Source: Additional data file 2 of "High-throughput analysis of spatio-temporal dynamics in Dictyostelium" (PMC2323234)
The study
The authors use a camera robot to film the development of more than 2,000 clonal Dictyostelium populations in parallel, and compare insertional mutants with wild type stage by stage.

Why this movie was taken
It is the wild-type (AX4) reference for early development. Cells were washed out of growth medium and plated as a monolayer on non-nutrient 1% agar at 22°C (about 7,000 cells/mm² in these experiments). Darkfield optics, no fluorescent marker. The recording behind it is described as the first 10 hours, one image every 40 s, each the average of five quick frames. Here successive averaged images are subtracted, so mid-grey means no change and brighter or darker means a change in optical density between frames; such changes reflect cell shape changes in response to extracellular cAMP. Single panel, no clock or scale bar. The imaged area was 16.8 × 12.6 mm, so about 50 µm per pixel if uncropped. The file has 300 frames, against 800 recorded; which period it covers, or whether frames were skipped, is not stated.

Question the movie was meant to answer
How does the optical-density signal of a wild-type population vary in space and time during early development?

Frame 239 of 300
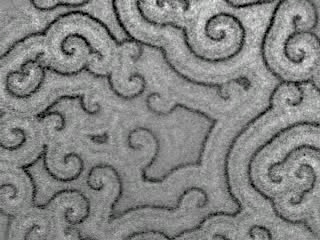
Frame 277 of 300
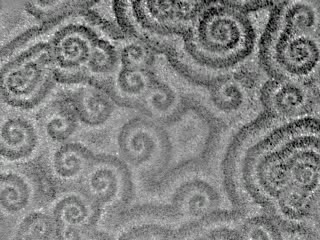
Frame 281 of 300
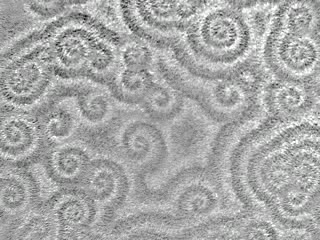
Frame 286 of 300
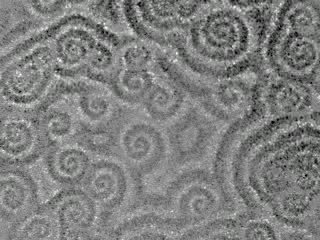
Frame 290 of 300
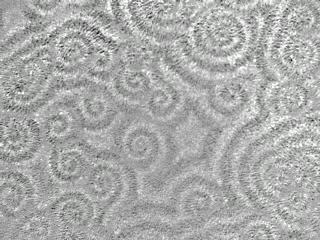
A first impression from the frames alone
The response seems to soften at spiral cores first and along the outer arms later. In frame 231 the dark bands are thin almost everywhere. In frames 239-240 the inner turns near the upper-right and right-hand cores are greyer and flanked by bright halos, while the outer arms and territory-border fronts remain thin and dark. By 248-257 the broad form extends further out, and by 265 it covers most arms. Outer and inner cells receive pulses at the same frequency, so pulse rate alone should not make the core change first. Inference: a slow change of state spreads outward behind the fast waves, perhaps through inward crowding, front curvature or altered cAMP background near the core.

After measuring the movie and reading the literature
Slime-mould wave response softens across the field
In one dish of starving slime-mould cells, the sharp brightening each cAMP wave triggers became slow and rounded around all 27 spirals before streaming; spiral centres led by at most about two minutes on average, and after allowing for image blur no consistent lead could be shown.

The test that matters most went against the reader's ordering. Corrected for 1.2 px of image blur, cores changed first in 12 of 27 spirals at the 65% level, no better than chance. Blur could only be estimated, and there is no second dish.

As a cAMP wave passes, Dictyostelium cells briefly change shape and scatter more light; here that brightening is dark. The first reader saw the dark bands soften at spiral cores, then along the arms, and inferred a slow state spreading outward.

The softening is real. Folding each place's signal by its own phase, the rise 20-32 px from a core lasts 1.2 frames at 206-222, 1.8 at 244-256 and 2.9 at 260-272, and a quick rebound after the spike vanishes. The second-to-first harmonic ratio fell by more than a quarter between frames 214 and 250 in the arms of 27 of 27 territories, and likewise in the raw movie of the same cells. Arm period shortened by over 1% in none of the 27, so faster pulsing is not the cause there. Territories were not in step: they crossed the same level over 12-16 frames.

The order within a spiral is weaker. The core ring was already blunter in 27 of 27, so a fixed visual threshold is crossed there up to 16 frames early. Compared with its own earlier waveform, the core leads by about 3 frames pooled, fading by 16 px, with no delay from 16 to 50 px; per spiral it is 18-20 of 27. The pipeline does detect a synthetic outward spread. The named upper-right core did not lead at two of three levels. Waves near cores are slower and closer together, so fixed blur rounds them more: adding blur enlarges the lead. At the 80% level a lead persists after correction (17 of 27, p=0.055), so a short local lead is not excluded. A tip orbiting 2 px with no state change gives a comparable core deficit, though the simulation was irregular further out.

I conclude that every territory softened, that a state spreading outward is not supported, and that any core lead is short and unproven. Geometry as the cause is inferred; the cellular cause is untested.

The paper notes non-sinusoidal waves but analyses only the main frequency, averaged over space (Figs 1, 3, 4, 5). PMC10027319 reports slower, thinner, more frequent cAMP waves of constant pulse shape. What remains is a longer optical response at steady arm period, in one dish. Several dishes at 5 s intervals and higher magnification would decide.

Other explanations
A. Slow state front spreading outward: 0.05. For: uncorrected lead within 16 px. Against: no further delay to 50 px; synthetic control would have shown it; only 12/27 core-first after 1.2 px correction.
B. Real local core lead of 1-3 frames from crowding or faster pulsing: 0.25. For: raw brightness rises only near cores on median (frame 240: +2.1 at 5-8 px, +0.4 at 8-12); core period shortens first (5.59 v 6.36 frames at 260). Against: at 230 periods differ by 3%; counts fall to chance with correction.
C. Pulse rate drives softening in arms: 0.05. Against: arm period changed -0.7 to +4.8% over 214-250, shortened by over 1% in 0 of 27, while R fell in 27 of 27. The reader's premise of identical frequency in core and arm is nevertheless inexact.
D. Curvature, slower and closer waves, and blur near the core: main source of the standing deficit, about 0.7. Wavenumber 0.296 (5-8 px) v 0.233 rad/px (20-25 px) at 215, and 0.418 v 0.276 at 260.
E. Display scaling, dropped frames, saturation: rejected. Saturation 0.05%, no repeats, frame medians removed.
F. Dish-scale gradient (lighting or density): contributes. Earlier toward right and brighter rim (Spearman -0.25 with x, -0.16 with brightness), but all covariates explain R2 0.13.

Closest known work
PMC10027319 (opened, passages) is nearest. During spiral progression cAMP waves become more frequent, slower and thinner, tip circulation contracts from about 100 to 20 um, and this precedes clear density change. Same: maturation of spirals before streaming, slowing waves. Differs: it reports single-cell cAMP pulse profile constant, whereas here the optical response lengthens; core-versus-arm response shape is not treated in the passages read. Left as new: only the time-lengthening of the optical response at steady arm period in one dish.
PMC6478855 (opened, passages): optical-density and cAMP waves in late aggregates, period falling from 8 to 2-3 min; no core-first softening in passages read.
PMC4938087 (opened, passages): darkfield waves as surrogate for cAMP; optical density cannot separate reduced motility from reduced cAMP.
PMC3547869 (opened, passages): contact and light-scattering oscillations; no spatial order.
PMC2699541 (abstract only): developmental-path model of spiral placement.
From memory, unverified: older work on spike and sinusoidal light-scattering oscillations (Gerisch; Siegert and Weijer 1989), which may already cover the change.

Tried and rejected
Fixed-threshold timing (dominated by standing core deficit); lead at own-baseline thresholds (18-20 of 27 uncorrected, near or below half after 1.2-1.6 px correction at 65% and 50%, still 17-18 of 27 at 80%); flipped core maps as nulls; synthetic simultaneous and spreading softening; synthetic rotating tips (static deficit reproduced, irregular with radius); amplitude-based onset time (noisy, Spearman 0.25 with softening); R-distance correlation given period (0.32 at 240, 0.12 at 260; not decisive). Singularity wander from smoothed phase (0.5-0.8 px rms) cannot measure true tip orbit. Claim of near-synchrony across the dish withdrawn: spread 12-16 frames. Claim that arms had no density change narrowed: median brightness change -0.1, range -3.2 to +1.4.

